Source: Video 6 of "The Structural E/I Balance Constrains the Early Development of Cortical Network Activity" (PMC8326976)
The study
The authors grow dissociated dorsal cortex neurons from embryonic day 16 wild-type rats and add different proportions of GABAergic interneuron precursors from the medial ganglionic eminence of embryonic day 14 VGAT-Venus rats. They follow cell numbers, synaptic currents and spontaneous activity for four weeks.

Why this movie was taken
It is one of six recordings comparing low (T05), medium (T25) and high (T45) interneuron networks at 14 and 28 days in vitro. This one is T45 (80 interneuron precursors plated per 100 cortical cells) at 28 days. Cells are loaded with the calcium dye Fluo-4 AM; no stimulus or drug is described. Single greyscale field, 20x lens, recorded at 1 Hz in 4 min sessions. The paper subtracts each frame from the preceding one to find active cells; the dark frames look like such difference images, where brightness would mean change rather than calcium level, but this is not stated. No clock or scale bar.

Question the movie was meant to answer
When do cells in this network change their calcium, how often, and how many do so together?

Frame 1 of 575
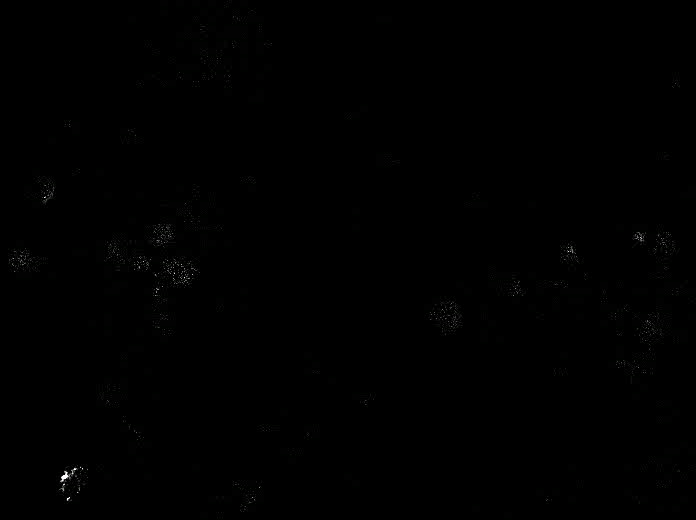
This four-week-old cortical network is built from excitatory projection neurons, which release glutamate, and a large added population of GABAergic interneurons, probably with glia among them. Recurrent glutamate synapses let spiking spread from cell to cell. When a neuron fires a burst, voltage-gated channels, and NMDA receptors where present, admit calcium. Fluo-4 then brightens within a fraction of a second and fades over seconds as pumps and exchangers clear the ion. In other cortical cultures GABA has usually become inhibitory by this age, so interneurons can restrain or shape network bursts. With no stimulus described, the recording asks how often this interneuron-rich network activates itself, and how many cells join in.

At this moment the network appears to be between events. If this is a difference image, the dark field means little calcium is changing, not that cells are absent or calcium-free. A dozen or so cell bodies, several of them clustered, show only sparse grain, more like photon noise from dye-loaded somata than a coordinated calcium rise. One cell near the culture's lower left stands out with intense, patchy signal along its edge; a local calcium change is possible, but so is slight movement of a very bright, perhaps unhealthy cell. One frame cannot separate these.

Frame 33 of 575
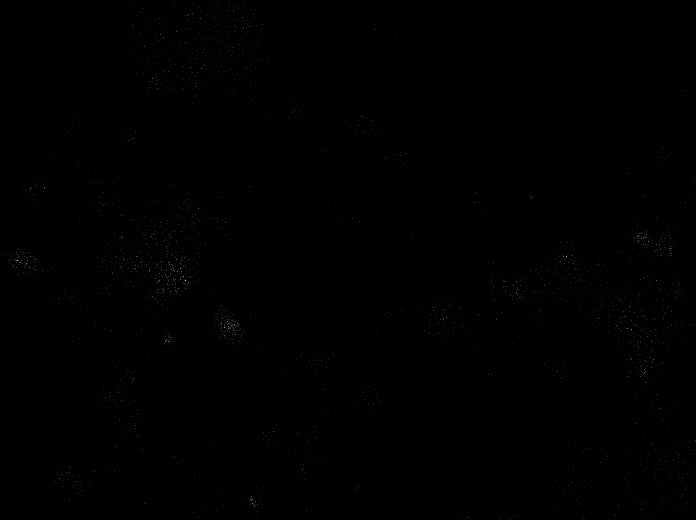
A subset of the network became active together, with single cells firing before and after. Each picture is held for two or three frames, so at the stated 1 Hz one picture is about one second. A left-hand cell surged alone at frames 3 to 7. At frames 10 to 12 about half a dozen somata spread across the culture then lit up across the whole cell body, two of them strongly, as expected when firing opens voltage-gated calcium channels. Most other cells stayed silent, so this was a partial event, probably driven by shared glutamatergic input. Inhibition may have limited its spread, but this movie alone cannot show that.

By frame 17 those cells had gone quiet, meaning their calcium was no longer rising quickly, not necessarily that it was back at baseline. A right-hand soma surged nearly alone at frame 25. Two neighbours below the cell cluster then changed weakly a few seconds apart, one near frame 27 and the other now, so they are not locked together.

The outlines around many round somata at frame 6 suggest a small focus shift, not calcium entry. The lower-left cell kept flickering in patches without filling, which favours movement of an unhealthy cell.

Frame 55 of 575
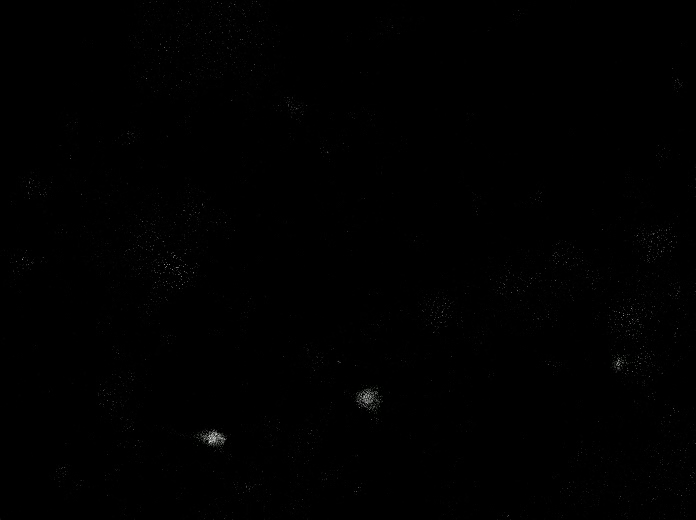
The network has fired a burst through most of its visible cells and then fallen back to small, changing groups. At frame 35 roughly thirty somata brightened within a single one-second picture, a large low soma most strongly, with thin processes running from it, so calcium rose in neurites as well as cell bodies. The diffuse patch at the top brightened with them, probably cells or neurites out of focus. No build-up preceded this. In other rat cortical cultures such bursts spread in about a tenth of a second through AMPA receptors and are sustained by NMDA receptors (PMC6742722), so the order of recruitment is too fast to see here. By frame 37 most of these cells had stopped rising; their calcium decline would not show.

Two lower-middle somata, both active in the event near frame 12, changed again weakly at frame 37 and more strongly together now, with a third, fainter cell far to their right. Repeated pairing suggests shared excitatory input or a connection between them.

At frame 47 the right-hand soma surged almost alone, perhaps an intense burst that its neighbours did not follow. At frame 52 the left-hand cell surged with the touching upper pair and two upper-central cells, so only part of the network re-engaged.

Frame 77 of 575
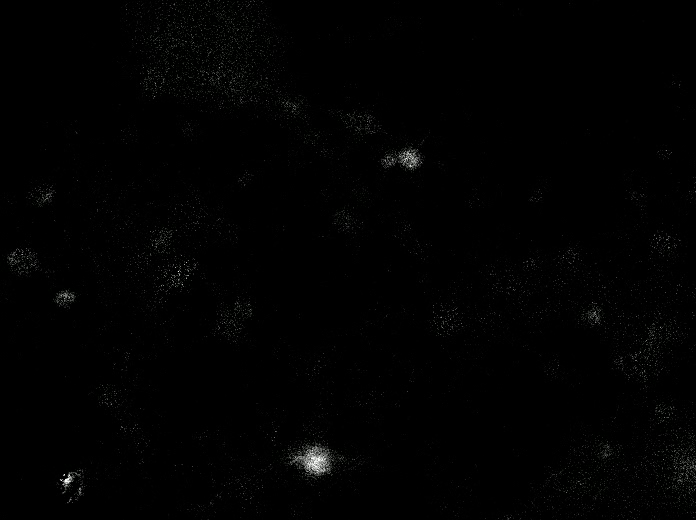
Since its broad burst the network has activated in small, shifting groups, and the currently active set includes a strongly changing low cell that also led that burst and has been quiet since. Its whole soma fills, with faint signal on either side, probably calcium in proximal dendrites because processes were visible there at frame 35. Two touching upper cells, a right-hand soma and a left-hand cell that acted alone at frame 59 change with it. The large diffuse patch at the top brightens again, as it did in the burst, so its signal is more likely out-of-focus cells or neurites than movement, although slight movement may still add weak grain to other cells while the lower-left cell flickers.

The lower-middle pair changed together again at frame 62, more weakly, after being silent at frame 59. This further coincidence strengthens the case for shared input or coupling. Both are silent now, so that input is separate from whatever drives this group. At frame 66 two other cells beside the cluster paired briefly, then near-quiet followed at frames 70 and 73. Inhibition could keep such groups separate, but this is a guess.

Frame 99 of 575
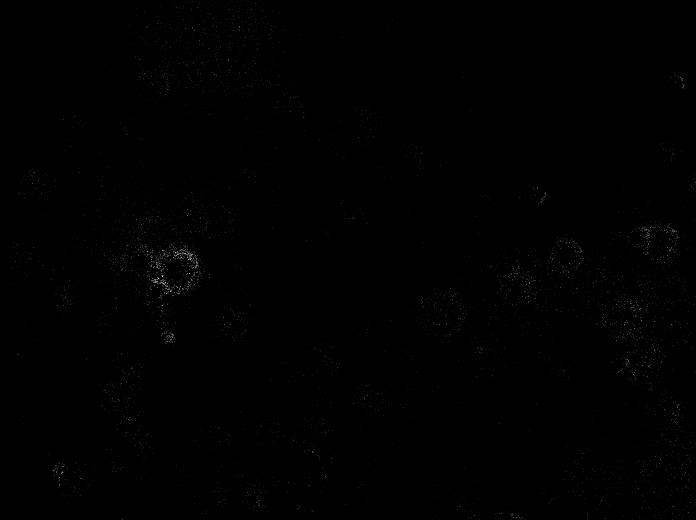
The network followed one group event with a second, largely different one, then dropped into a quieter stretch in which cells mostly change calcium alone. At frame 78, one picture after the low cell's group, about nine somata rose together: the lower-middle pair, an upper-central cell, a cell beside the cluster and the left-hand cell among them, while the low cell and the touching upper pair no longer rose. Activity may have passed from one set to the other, though one-second pictures cannot show a path. By frame 81 this had ended.

At frame 84 one compact soma right of centre filled strongly and evenly, as a burst of spikes would produce, yet its neighbours stayed near the noise level and its own rapid change was over by frame 88. Its output may be too weak to fire them, or it may be an interneuron; this recording cannot identify it. A small central cell changed weakly at frames 88 and 92, while another below the cluster changed at frame 95 and again now, suggesting low-rate firing or slow calcium handling.

The rings now around the large cluster cell and several right-hand somata, with dark centres, resemble frame 6. They probably reflect another slight focus shift, so they should not be counted as synchronous calcium entry.

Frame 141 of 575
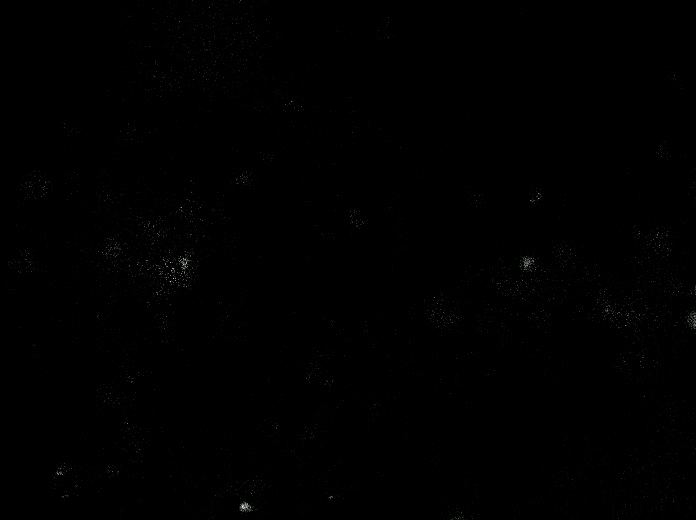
The network has fired two broad events and one partial one, each confined to a single picture, with single-cell firing between them. At frame 100 almost every object brightened, including debris, while the left-hand cell barely did, so the field probably moved. One picture later, at frame 102, about twenty somata filled evenly: the left-hand cell, touching upper pair, a band of upper-central cells and right-hand somata, many of them the cells that fired at frame 35. This is a real burst, perhaps provoked by the disturbance, perhaps coincident. At frame 122 about nine cells joined, including the left-hand cell, upper pair and lower-middle pair, but few of the upper-central band. At frame 139 a burst of about thirteen followed. The same cells returning suggests a stable assembly bound by recurrent glutamatergic excitation that sometimes engages only in part.

The small cell below the cluster kept rising over several pictures, from frame 98 to about 112. That slow climb, longer than the one-second rises in the bursts, could be sustained firing or slower store release, and the shift at frame 100 inflates one step.

A compact right-of-centre soma changed at frames 113 to 115 and 136, and changes again now with a cell at the lower edge.

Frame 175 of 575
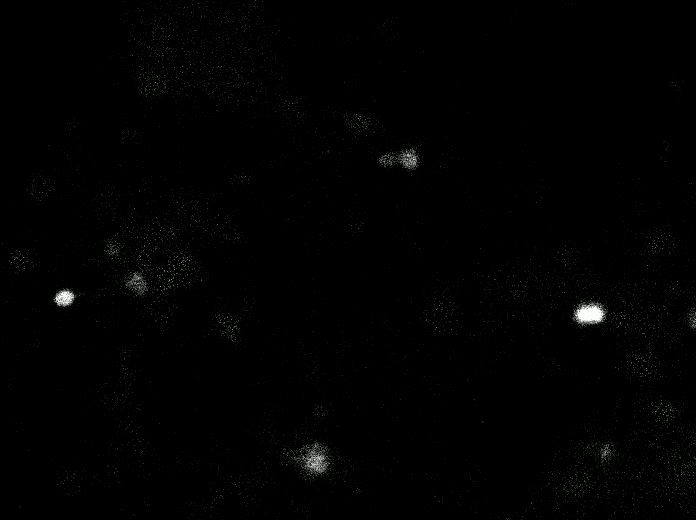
The network has moved through a series of small, distinct units into a partial group event, with about nine scattered somata now changing calcium together. A compact left-hand cell, two touching upper cells, the low cell with its diffuse halo and an intensely active right-hand soma take part, much as at frame 76; the left-hand cell and upper pair had also re-engaged at frame 144, one to two seconds after the frame 139 burst ended its rise. Their return suggests a loosely coupled assembly, probably sharing recurrent glutamatergic input. The upper-central band stays out, so the full network has not ignited. The lower-left cell is not flickering and the active somata fill evenly, so calcium change explains this better than movement does.

The lower-middle pair acted as its own unit, rising together at frames 156, 161 and 173 without the assembly. The right-hand soma surged at frame 158 with no comparable partners. At frame 161 only its left half rose and at frame 166 only its right half, so it is probably two touching cells that often fire together. They can burst without visibly recruiting the group. Most cells remain near noise; inhibition could limit spread, but sparse excitatory connections could too.

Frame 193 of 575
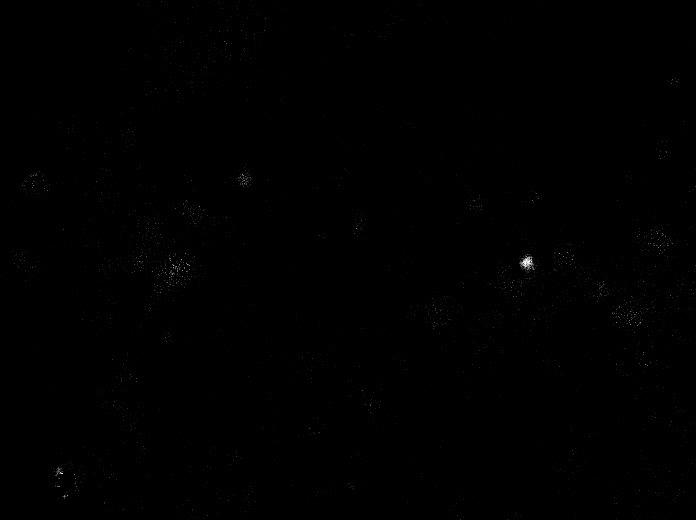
The network has just fired one of its broadest bursts so far, then returned to near-silence with one compact soma right of centre active. At frame 190 close to thirty somata across the culture filled together, about as many as at frame 35. They included the left-hand cell, touching upper pair and right-hand soma from frame 175, the full upper-central band that had stayed out of that event, and a group of compact somata at the low cell. That band joins broad bursts and is nearly silent otherwise, so ignition looks close to all-or-none for it, as expected when recurrent glutamatergic excitation crosses a threshold.

Inhibition therefore does not confine activity to small groups, though it might help end the event: little was rising at frames 187 and 193. At frame 185 round cells and debris brightened together, a field shift and not firing; the burst came two pictures later, which may be coincidence. The right-hand soma had surged nearly alone at frame 181, so it is not a sufficient trigger. At frame 184 the lower-middle pair rose together again, and its spindle-shaped left member showed signal in thin processes, probably calcium in dendrites.

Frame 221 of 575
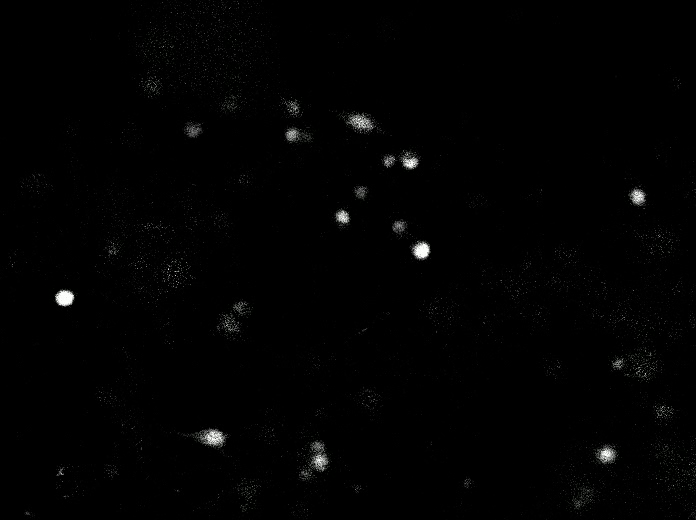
The network has fired another broad group event: roughly twenty somata now raise calcium together, somewhat fewer than at frame 190, about 13 seconds earlier. The upper-central band, the left-hand cell and the somata at the low cell take part again, so this is probably a recurring assembly, ignited when recurrent glutamatergic excitation outruns inhibition. The lower-left cell barely flickers and the somata fill evenly, which makes movement an unlikely cause. The left member of the lower-middle pair is strong too, and signal tapers from one side of it, probably calcium in a proximal dendrite; its round partner does not rise clearly, so the burst recruits one of the pair.

Before this, the left-hand cell surged alone at frame 198 and the pair changed weakly together at frame 217, so neither needs the group to fire. The assembly itself stayed near noise up to the picture before ignition, with no visible build-up. In other cultures and models, synaptic depression ends such bursts and slower cellular adaptation sets the pause (PMC3795681); that may apply here.

The compact right-of-centre soma active at frame 193 did not join, nor did the large cluster cell, so membership remains selective.

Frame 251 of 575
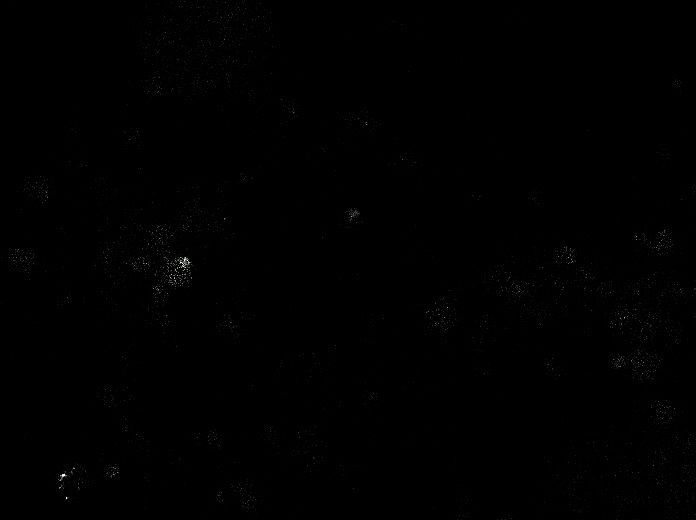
The network has fallen back from its broad event into sparse firing, with one incomplete return of the assembly. By frame 226 the group's rapid rise was over, and a compact right-of-centre soma surged alone. At frame 233 the lower-middle pair rose weakly together. At frame 236 the left-hand cell changed strongly again, while the left member of that pair and the touching upper pair changed only weakly and the upper-central band stayed near noise. So even several core cells together need not ignite the full group. Their synapses or excitability may still have been recovering, or inhibition may have checked the spread; the frames cannot separate these.

By frame 241 this partial event had ended. The lower-edge cell then went from faint to strong change by frame 246, with only one upper member of the touching pair weakly active. Now a small central cell changes faintly, and signal in the large cluster cell concentrates at one edge, as it did weakly at frame 236. That could be local calcium entry or a small overlapping cell, and since the lower-left cell is flickering, slight movement remains possible.

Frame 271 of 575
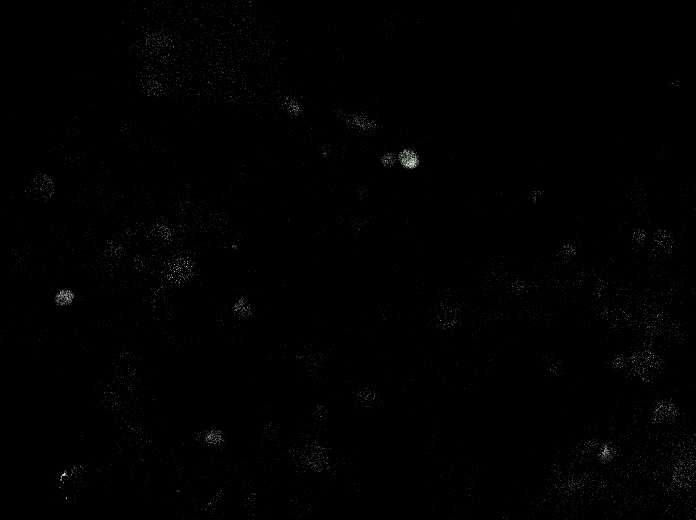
The network fired another broad burst and has since re-engaged only part of its assembly. At frame 254 roughly two dozen somata filled together, including the left-hand cell, the low group and the upper-central band, where a spindle-shaped cell also showed a thin process, probably a dendrite. No build-up was visible at frame 251, and nothing in the group was still rising by frame 258, as expected if recurrent glutamatergic excitation spreads quickly and then fails.

This burst came about 13 seconds after the one at frame 221, which itself followed the one at frame 190 by 13 seconds. Earlier gaps between broad bursts were longer and unequal, about 15 to 28 seconds, so a recovery period may set a minimum wait without a fixed rhythm. Now one of the touching upper cells, the left-hand cell and a lower right-hand soma change again, with the left member of the lower-middle pair weak and the upper-central band mostly quiet. As at frame 236, this incomplete return fits partial recovery or inhibitory restraint.

A compact right-of-centre soma missed the burst but surged at frame 261, so it is not simply silent; the lower-middle pair changed together again at frame 268.

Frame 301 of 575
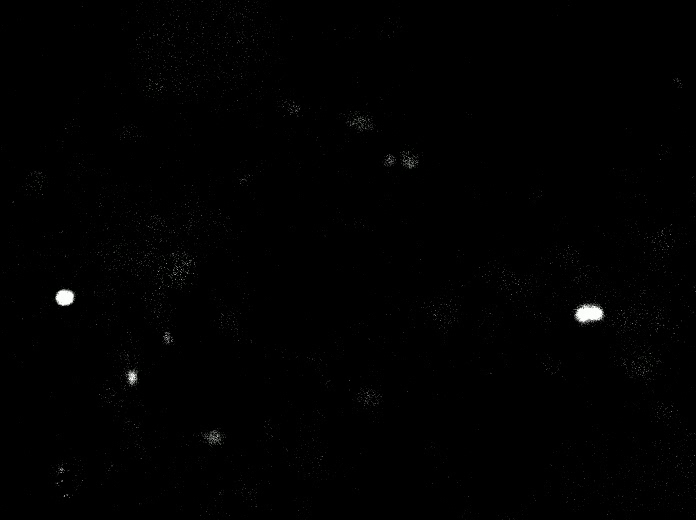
The network stays in small, partly overlapping groups, and no broad burst occurs in this stretch. At frame 284, about 13 seconds after the last broad burst, the left-hand cell surged, but only a few upper-central cells and the left member of the lower-middle pair changed with it, weakly. Nothing broader precedes or follows it in the neighbouring seconds, so the assembly engaged without fully igniting, through incomplete recovery, too little excitation or inhibition.

Now the left-hand cell surges again, together with the two-lobed right-hand soma. A small cell at lower left joins, while the left pair member and the touching upper pair change weakly. The right-hand soma was also active at frame 291 without the left-hand cell, when a cell in the cluster rose beside it, so the two are not locked together, though they may share input.

At frames 281, 286 and 296 a round left-hand cell showed a crescent that switched sides while the lower-left cell flickered, which points to slight movement. That flicker is weak now and the strongest somata fill evenly, favouring calcium entry.

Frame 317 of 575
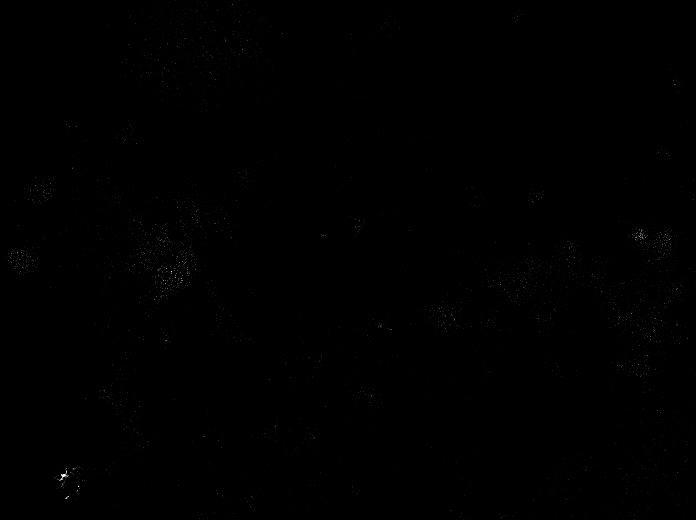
The network ignited another broad burst after a stretch of sparse firing, then fell near-silent again. At frame 314 roughly twenty somata filled evenly, including the left-hand cell, the upper-central band and the touching pair, with the low cell only weak. The lower-left cell was not flickering, so movement is unlikely. Only the small cell below the cluster was faintly active at frame 312, and nothing in the group is still rising now, again fitting fast recurrent excitation that soon fails.

This burst came about 25 seconds after the last, with partial events at frames 284 and 301 between. Broad ignition is therefore irregular: the left-hand cell and parts of the upper group can engage several times before the whole assembly follows, perhaps through incomplete recovery or inhibition.

Beforehand, the small lower-left soma near the flickering cell surged alone at frame 304, and the left-hand cell changed strongly at frame 306 without igniting the group. At frame 309 only the left lobe of the two-lobed right-hand soma changed, supporting two touching cells; neither visibly joined the burst.

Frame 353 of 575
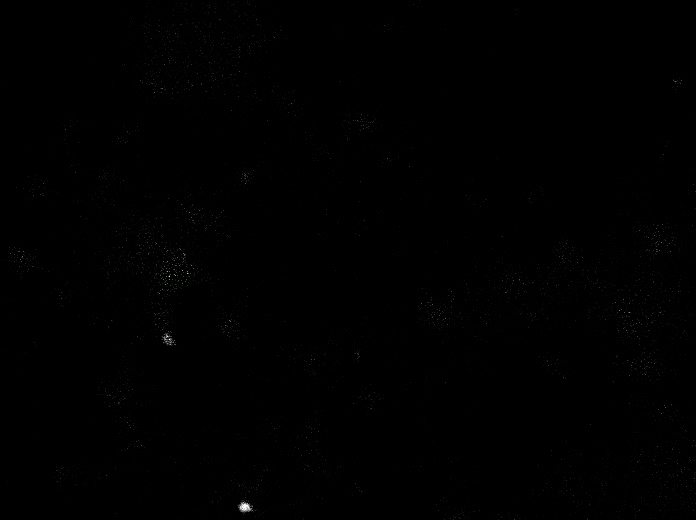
The network has stayed in sparse firing since the burst at frame 314, with one to three cells changing at a time and no broad recruitment in any picture. The lower-middle pair gave the strongest event: both cells rose sharply at frame 318, a second or two after the burst they had sat out, and again weakly at frame 338. The pair can therefore fire when the assembly has just gone silent, so it probably runs on its own shared input or mutual connection.

At frame 345 an upper-central soma surged nearly alone. A slightly lower neighbour changed weakly at frames 323 and 348; the two did not fire strongly together, so closeness alone does not lock them.

The lower-edge cell went from faint change at frame 347 to an intense surge now, as it did around frames 134 to 141 and 241 to 246. Repeated firing may build into a burst in this cell. The small cell below the cluster also went from faint to stronger over the same frames, perhaps through shared input, perhaps by chance. The flickering lower-left cell is quiet, so movement is an unlikely cause.

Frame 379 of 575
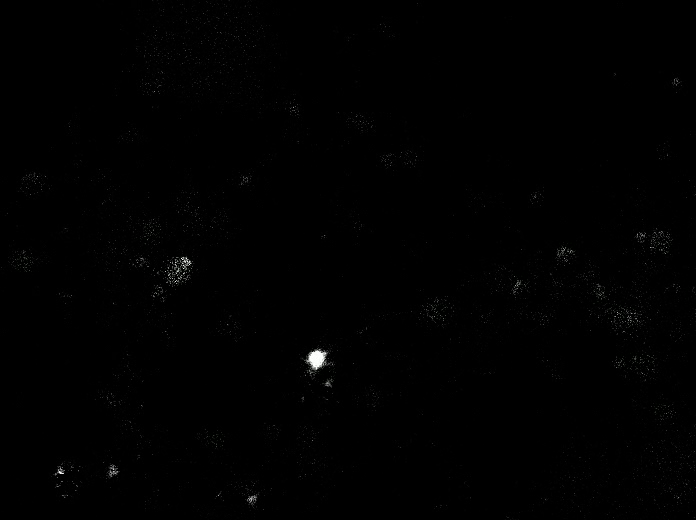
The network fired a broad burst at the start of this stretch, and one central cell has since begun a slow, intense, nearly solitary rise. At frame 355, about 17 seconds after the previous burst, roughly eighteen somata filled together: the left-hand cell, upper-central band, touching pair and a very strong low cell, with the diffuse top patch brightening too. The rise was over by frame 357, when only the small cell below the cluster and one beside the large cluster cell stayed active; near-silence followed at frames 362 and 366.

At frame 370 the lower-middle pair rose with a very strong lower-edge cell. Several round cells brightened along one side while the lower-left cell flickered hard, so much of the apparent group was movement and not a partial burst.

The central soma was faint at frames 370 and 374, stronger at 377 and is intense now, a rise of at least three seconds where most cells here finish rising in one. At frame 377 branched processes below it lit with the soma. Glial calcium signals in other preparations are slow and depend on store release (PMC11727817), so this may be a glial cell, though sustained neuronal firing is possible. Edge signal in the large cluster cell coincides with movement.

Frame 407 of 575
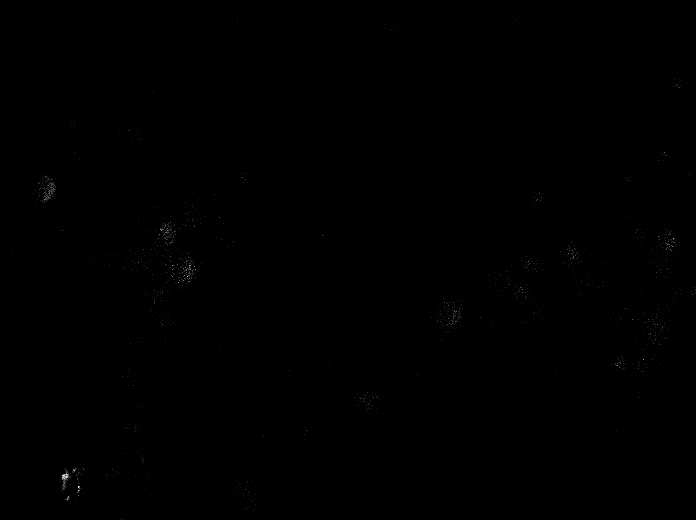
The network has fired two broad bursts about nine seconds apart, the closest pair so far. At frame 381 some thirty somata rose together, including the left-hand cell, upper-central band, touching pair, right-hand soma and the left member of the lower-middle pair; crescents on round cells show that slight movement inflates the count. At frame 403 an even larger burst recruited the same band, a very strong low cell and hazy regions at the top and lower right, with fine processes visible between somata, so calcium rose widely in neurites. By frame 407 the rise had ended. Two such bursts within nine seconds mean that any recovery period can be short.

The right-hand soma filled intensely at frame 402, alone, one picture before the second burst. It could have helped ignite it, but the same cell had surged at frames 158 and 181 with no burst in the next few seconds, so it is not a sufficient trigger.

The slow central cell kept rising through frame 381 and weakly at 384, about five seconds in all, and an upper-central cell changed moderately then.

Now the left-hand round cell, the large cluster cell and a right-of-centre soma brighten along the same side while the lower-left cell flickers, pointing to a slight sideways shift.

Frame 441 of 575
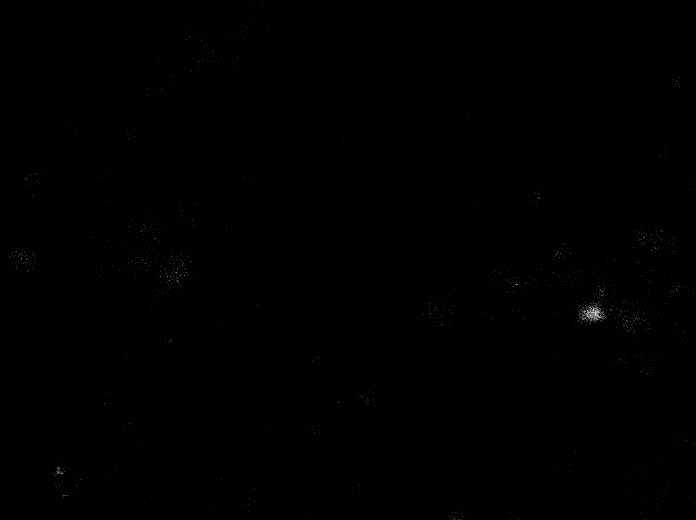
The network has fired another broad burst, about 14 seconds after the one at frame 403, within a stretch otherwise dominated by one right-hand burster. At frame 437 roughly twenty somata filled evenly in one picture: the left-hand cell, upper-central band, touching pair, the low group and both members of the lower-middle pair. The rise was over by frame 440, and the assembly had shown no build-up.

The right-hand soma filled intensely at frame 413 with no burst following, faintly at 428 and intensely again at 432, two pictures before the burst. It did not rise clearly within the burst itself but is rising again now, mainly in its right lobe. Its calcium may still have been high from frame 432, or it may not share the burst's input. Such a sharp, whole-soma signal suggests spike bursts opening voltage-gated calcium channels rather than a slow glial rise. Intrinsic excitability or private input could drive it.

The lower-middle pair also rose alone at frame 420, and a small cell below the right-hand group at frame 408. The crescent on the round left-hand cell at 418 coincides with lower-left flicker, so it again looks like movement.

